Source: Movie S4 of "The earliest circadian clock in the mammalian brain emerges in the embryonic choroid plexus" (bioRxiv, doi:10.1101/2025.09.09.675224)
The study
The authors culture brain slices and isolated tissues from mouse embryos of different ages and record bioluminescent clock reporters for days, to ask when and where circadian clock activity appears during development.

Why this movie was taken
It follows one fourth ventricle choroid plexus (4VCP) dissected from an embryonic day 13.5 PER2::LUC embryo, so the tissue can be watched without the rest of the brain or the mother. PER2::LUC is a fusion of the clock protein PER2 with luciferase; with luciferin in the medium, brighter pixels (greyscale) report more PER2. The explant sits on a culture membrane at about 37 °C. Single panel; the glowing tissue is the 4VCP explant. Wide-field cooled-CCD imaging through a 4x objective with a 0.35x reduction lens, one image per hour (60 min exposure, 4×4 binning). 169 frames; the printed clock runs from 1 to 169 h. Scale bar 500 µm.

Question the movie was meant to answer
How does the PER2::LUC signal of the isolated explant behave over days in culture, is there any temporal pattern, and does it differ across the tissue?

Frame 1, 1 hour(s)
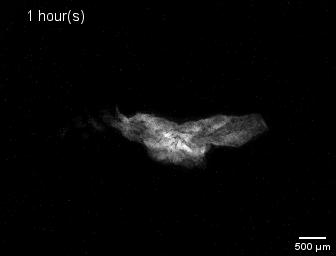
The fourth ventricle choroid plexus is a folded sheet of secretory epithelium over a vascular stroma. It forms in the hindbrain roof, and its main job is to make cerebrospinal fluid. In mature cells, CLOCK and BMAL1 switch on *Per* and *Cry*, and PER and CRY proteins accumulate, repress their own transcription and are degraded, a loop that takes about a day. The adult plexus is known from other work to be a strong oscillator, with gap junctions helping its cells stay in step. At embryonic day 13.5 the tissue is still growing and differentiating, so the experiment asks whether its cells can run this loop without maternal or other brain signals, and whether they do so together.

At 1 h the explant is alive and already makes PER2: the whole tissue glows, across two lateral arms joined by a central mass, with a faint patchy extension beyond one arm. Signal is strongest in the centre and weaker along the arms and lower fringe. That could mean more PER2 per cell, but folded or thicker epithelium stacking more cells in the light path is just as likely. PER2 being present does not show a working clock; one time point cannot separate steady expression, a response to dissection and fresh medium, or one phase of a cycle.

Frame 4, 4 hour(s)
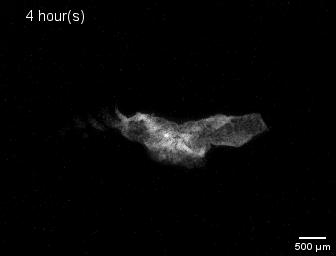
PER2::LUC output dips slightly, but regions move in opposite directions, so this is not simple clearance of PER2 across the explant. Total signal falls by nearly a tenth by 3 h and then levels. The central mass loses about 9%, while its lower fringe and the flat interiors of both arms lose about a fifth. Over the same hours the upper rim of the arm with the patchy extension brightens by about 15%, and the tip of the flat arm dips and then recovers by 4 h.

One tissue gaining while its neighbour loses, within three hours, suggests that the sheet is settling or refolding on the membrane and stacking more cells along its edges. Real differences in PER2 phase remain possible. In mature clocks, casein kinase 1 phosphorylates PER2 and marks it for the proteasome, and the protein lasts only hours, so turnover could account for part of the dimming. A fading burst triggered by dissection, or luciferase settling after luciferin was added, would look much the same.

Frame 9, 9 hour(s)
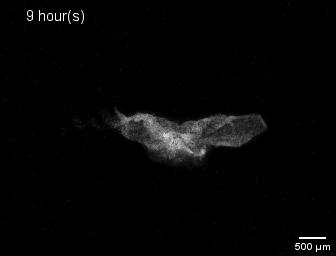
Cells in the central mass hold their PER2 level until about 6 h and only then begin a steady loss, so general clearance starts later than the first dimming suggested. Total signal falls by about 13% between 5 and 9 h. The bright focus in the central mass stays distinct until about 8 h and then sinks toward its surroundings. The tip of the flat arm and the upper rim of the other arm brighten until about 6 h and then join the decline. The lower fringe loses more than a third and is very faint by 9 h, and the patchy extension also fades.

A simple drop in luciferin supply should dim everything in proportion, so the unevenness suggests local differences in PER2 turnover or phase, or a sheet still changing its folds. Thinning of the fringe, or poorer cell survival there, could also contribute. The ridges that gained signal earlier now dim with the rest, though the outer rim of the flat arm stays crisp.

A fall that becomes general fits PER2 clearance in a clock cycle, but also a fading culture response; only a recovery would favour the clock.

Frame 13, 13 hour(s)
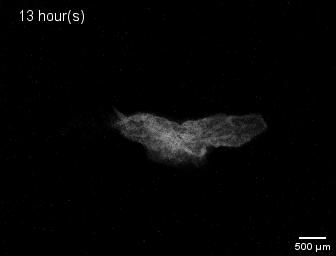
The explant now declines almost as one population, which suggests its cells share a phase of net PER2 loss. The central mass loses about 18% in four hours and its bright focus fades into its surroundings by 12-13 h. The rims of both arms and the flat arm's tip lose close to 30%, so the arms fall at least as fast as the centre, and the patchy extension is almost gone.

The lower fringe is the exception: it stopped dimming at about 10 h and stays at a very low, level glow. Its cells may have reached their PER2 minimum early, but signal this close to the floor cannot fall much further, so an earlier phase is only a guess. The dark pocket in the arm with the extension gains a little signal as its rim dims, whereas the flat arm's interior keeps falling. That difference fits local relaxing of the sheet more than renewed PER2 synthesis.

No region yet shows a clear recovery, so a clock cycle and a fading response to dissection remain equally possible.

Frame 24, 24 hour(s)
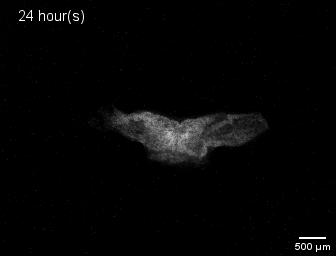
Cells throughout the explant have gone from net loss of PER2 to net gain, the reversal that a clock predicts and a fading culture response does not. The central mass reaches its low at about 18 h and then climbs by about a quarter to a bright midline focus at 24 h. Probably PER/CRY repression has lifted and CLOCK-BMAL1 is driving *Per2* again.

The turn is nearly simultaneous. The lower fringe, the rim of the arm with the patchy extension and the flat arm all pass their lows between about 15 and 19 h. The flat arm remains dim, yet its tip gains more than a third, so its cells follow the same cycle on a lower signal. Any lead of the fringe is an hour or so at most, too small to separate from noise here.

Dark pockets stand out again in both arms because their rims recover more strongly, so the earlier filling of one pocket was not a lasting PER2 rise. Tissue gathering at the midline could add to the focus, but a rise in every region makes thickness alone unlikely. One recovery is not yet a rhythm; a peak and second fall are needed.

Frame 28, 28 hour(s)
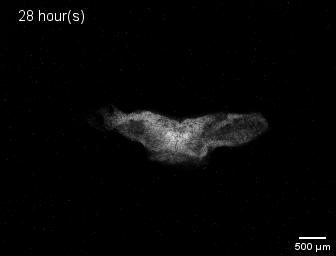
Cells in most of the explant are still making PER2 faster than they clear it, so the recovery continues rather than ending as a brief burst. The central mass gains another 17% and its focus spreads into a broad bright zone. The flat arm rises with it, by about a quarter at the tip and about a tenth in its dim interior, so the two regions are close in phase despite their difference in brightness. The upper rim of the other arm and the base of its patchy extension gain most.

The climb keeps its pace until about 26 h and eases only in the last two hours, perhaps because accumulating PER and CRY begin to restrain CLOCK-BMAL1; no peak is visible yet in the centre. The lower fringe levels off at about 26-27 h, which hints that its cells run slightly ahead, though few cells or thin epithelium there would also mute its rise. The flat arm's tip rounds slightly, so the tissue is still remodelling and local thickness may contribute to these contrasts.

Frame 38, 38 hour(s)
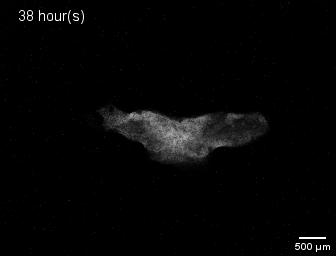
Cells across the explant have passed a PER2 peak and are again clearing the protein faster than they replace it. The central mass is highest at about 30-31 h and has lost nearly a fifth by 38 h, leaving a more even, dimmer glow. This is the second fall that a clock predicts, probably because accumulated PER and CRY now repress *Per2* while PER2 is degraded. The peak comes 12-13 h after the earlier low, half of a roughly daily cycle, but a second low and rise are needed to establish a rhythm.

The flat arm peaks at about 31 h and falls by a fifth, so it shares the centre's phase. The lower fringe also falls, by about 15% from a level it reached a few hours earlier than the centre. The base of the patchy extension peaks last, at about 33 h. These offsets suggest that the centre and fringe turn slightly before the outer parts of the arms, but the sheet is moving through its own folds and the fringe is dim, so they are tentative. The outermost glow of the extension draws in.

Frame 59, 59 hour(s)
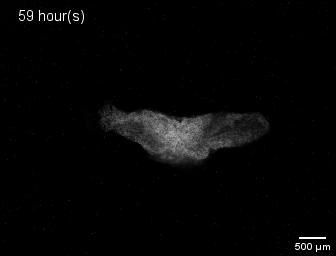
The explant completes a second PER2 low and a second recovery, the step missing from the earlier evidence for a rhythm. The central mass is lowest at about 45 h, brightens from about 47 h and reaches a new high at 57-59 h, when a bright zone again spans the midline. The two lows lie 26-27 h apart and the two highs about 27 h, which fits a daily *Per2* feedback loop running without maternal or other brain signals. A response to dissection alone would not be expected to recur on this schedule.

The rise takes as long as the first but in the centre is only about half as large, probably because cells are drifting out of step or their individual rhythms are weakening; these frames cannot distinguish the two.

The flat arm falls to its low within an hour or two of the centre and regains about 30%, and the lobe beside it brightens too, so the rhythm is tissue-wide. The upper rim of the other arm loses much of its earlier contrast and recovers only about a tenth, while the tissue around it keeps cycling. Local flattening of a fold explains that better than a loss of rhythm.

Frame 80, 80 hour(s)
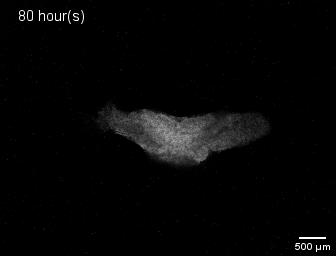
The explant passes its high at about 58 h, falls to a third low and is well into a third recovery, so its cells are still running the *Per2* loop after three days in isolation. The central mass drops by about 16% to a low at about 70 h and by 80 h has regained almost all of it. This low follows the last by about 25 h, which strengthens the case for a self-sustained rhythm.

The swing is much smaller than in the first cycle but close to that of the second, so the damping is not steady. Cells may have drifted partly out of phase, or single-cell rhythms may have weakened; single cells cannot be followed at this resolution. Luciferin depletion is a poor explanation, because total signal is higher at each successive low.

The flat arm still cycles: its tip and lower ridge dim to a low at about 70-73 h and brighten again by 80 h, an hour or so behind the centre at the tip and nearer three at the ridge. Its interior instead fills in steadily as ridges soften, probably because the sheet flattens. The lobe beside it becomes more compact, so remodelling continues alongside the rhythm.

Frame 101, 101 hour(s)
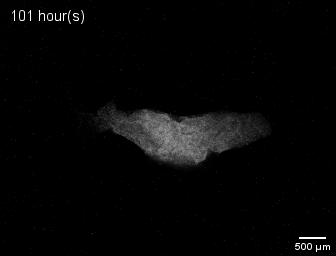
The explant passes another PER2 high and low, so its cells still share enough timing on day four for the loop to show at tissue level. The central mass is highest at about 84 h, falls by about 13% to a low at 94-95 h, and by 101 h is clearly rising, strongest toward the arm with the patchy extension. The high follows the previous one by about 26 h and the low by about 25 h, so the timing stays regular while the swing is shallow.

The flat arm follows with a smaller swing of about 5%, and its tip and lower ridge reach their lows at about 97 h, slightly after the centre. Its cells are therefore rhythmic but probably less well synchronised, or contribute a larger steady signal as the sheet thins and evens out. The tip is only beginning to recover at 101 h, which explains its dimness better than a lasting loss.

Total signal keeps climbing from cycle to cycle, so falling luciferin is not shaping this pattern; growth or spreading of living tissue probably raises the baseline. Faint signal now reaches out beyond the patchy extension, as if cells are moving onto the membrane.

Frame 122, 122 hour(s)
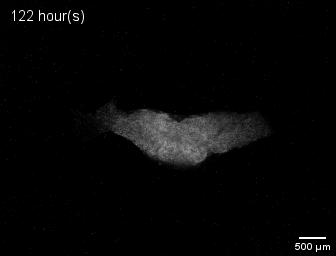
The explant runs another shallow PER2 cycle, so the brightening at 101 h was a real recovery. The central mass peaks at about 107-108 h and falls by about 16% to a low at 121-122 h, roughly 26 h after the previous low. Its cells therefore still share timing on day five.

The lower belly and the lobe beside the notch peak at almost the same time as the centre, but fall by only about 5%, which leaves them relatively brighter by 122 h. Their weaker swing on a rising baseline suggests thicker or growing epithelium, or cells less well in step, rather than later clearance of PER2. The lobe also rounds up, which supports a change in folding.

The flat arm swings in the same direction by only a few percent, with its high at about 110 h and its lower ridge turning last. Phase coherence between arm and centre is probably loosening, as expected if embryonic coupling is weak.

Faint signal keeps extending beyond the patchy extension, by roughly 0.3 mm since about 70 h. Probably PER2-producing cells are migrating out of the explant.

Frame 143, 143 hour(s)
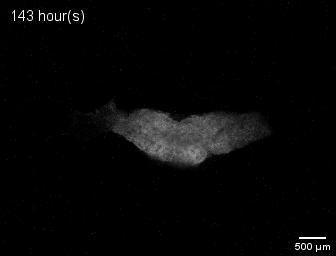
The explant runs another PER2 cycle, but its regions now share it unequally. Signal is highest at about 130-133 h, 23-24 h after the last high, and falls again by 143 h. The swing is clear in the part of the centre toward the arm with the patchy extension, and in the lower belly and lobe, which rise by roughly a tenth. The core of the central mass rises only by about 2% and then loses nearly a fifth. Some cells therefore still share a daily *Per2* rhythm on day six, while the core starts a decline that exceeds its earlier falls.

Total signal at 132 h is as high as at the start, so the core's loss is local rather than exhaustion of luciferin. Thinning, cell loss or lower PER2 in the core could each explain it. The belly also falls by about 10% after its high, but it and the lobe remain the brightest tissue, so their contrast is mostly a standing difference, probably thicker folded epithelium.

The flat arm peaks late, at about 138 h, which suggests it is drifting behind the centre, although its swing is very small. The base of the extension dims while faint signal spreads beyond it, as if cells are leaving it.

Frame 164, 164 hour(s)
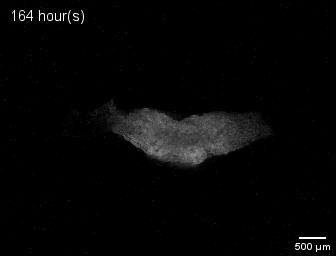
By day seven the tissue-level rhythm is barely detectable but leaves a trace at the expected time. The part of the centre toward the arm with the patchy extension rises by about 2% from 150 h to a small high at about 156 h, roughly a day after the last one. The core of the central mass only pauses in its decline at about 147-153 h before losing another tenth, and becomes the darkest part of the centre. A few cells probably still share the cycle, but this evidence is weak on its own.

The flat arm is brightening at the same time, by about 5% between 150 and 164 h while the centre dims. Its cells may now run many hours behind the centre, so the two would partly cancel in the summed signal; further filling of the sheet could look the same. Individual cells may also cycle out of phase or have weakened, so flattening of the sum does not show that the clocks have stopped.

The rounded lobe stays bright to about 156 h and then dims slightly while its outline barely changes. The explant keeps its shape and glows throughout, so many cells remain alive and making PER2.

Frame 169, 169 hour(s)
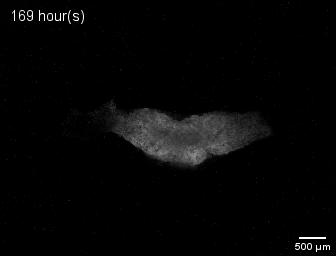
The explant ends the week with the core of the central mass still losing PER2, by about 9% in these five hours, while total signal falls by only about 4%. The lower belly and lobe dim slightly and the flat arm hardly changes. The next daily low would be expected at about 172 h, so the final fall could be the down-phase of a residual cycle, but the core has been declining for more than a day and slow loss explains it equally well. Total signal is still above the lows of the first three days, so this is local dimming more than general exhaustion.

Across the week, the isolated tissue shows repeated PER2 swings with a period of about 25-26 h. The first is largest, the next three are roughly half as large in the centre, and later ones fade. That supports a clock running within this embryonic tissue without maternal or other brain input. The flat arm cycles too, nearly in step at first and later more weakly and later in phase. Whether the damping reflects cells losing synchrony or weakening individual clocks needs single-cell traces or a resynchronising stimulus.

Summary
The fourth ventricle choroid plexus is a folded secretory epithelium over vascular stroma. In mature clock cells, CLOCK-BMAL1 drives *Per2*, and PER/CRY proteins accumulate, repress it and are degraded. This isolated E13.5 tissue seems to run such a loop. PER2::LUC is high at first, and after some hours of uneven change while the sheet settles, the whole explant falls to a low at about 18 h, perhaps partly as a dissection response.

The tissue then rises and falls repeatedly, with highs near 31, 58, 84, 108 and 131 h and lows near 18, 45, 70, 95 and 121 h, a period of about 25-26 h. In the centre the first rise is largest, the next three are roughly half as large, and later ones fade, with only a trace at about 156 h. Total signal climbs from 44 h to 132 h, so falling luciferin is unlikely to explain the damping over those days; cells probably lose synchrony or their own rhythms weaken. The sheet also remodels: ridges and pockets even out, a lobe rounds up and faint signal spreads outward. It still glows at 169 h, so many cells remain alive.

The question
Yes: PER2::LUC shows a damped, roughly daily rhythm across the explant, clear for about five highs. This supports a clock within the tissue that needs no maternal or other brain input during culture. Dissection or fresh medium may have started or aligned it. A period slightly above 24 h with damping resembles newborn explants of the same tissue, whose rhythms damp quickly and often run longer than 24 h (PMC5852131).

The signal does differ across the tissue. Both the centre and the flat arm swing, with similar relative size in the first cycles. The arm follows the centre by about an hour at first; later it swings less and appears to lag more. In explants followed with another reporter, the central region of this plexus also leads (PMC5852131). Because folding and thickness change too, the late phase differences are tentative.

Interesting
1. The central core changes from the brightest tissue at 1 h to the darkest part of the centre at 169 h, losing about a third of its signal after 132 h while the neighbouring lobe stays bright. Thinning, cell loss or a local fall in PER2 could explain it. The reversal is clear, its cause uncertain. Depth imaging, cell-death staining and a constitutive luciferase control would separate these.

2. The flat arm begins nearly in step with the centre but peaks at about 138 h, when the centre peaks at about 131 h, and then brightens to 164 h while the centre dims. Weak embryonic coupling may let regions drift apart and cancel in the sum. My confidence is low to moderate, because the late swings are only a few percent and the sheet is flattening. Single-cell bioluminescence, connexin staining, gap-junction block and a dexamethasone pulse would test this.

3. The patchy extension draws in early and forms a compact end by 59 h. From about 70 h faint signal advances beyond it, by about 0.4 mm by 143 h, while its base dims. Cells may be migrating out and still making PER2, but a loosening sheet is also possible. The spread is steady over days, its cause uncertain. Bright-field or nuclear-label tracking alongside PER2::LUC would show whether cells leave and keep cycling.

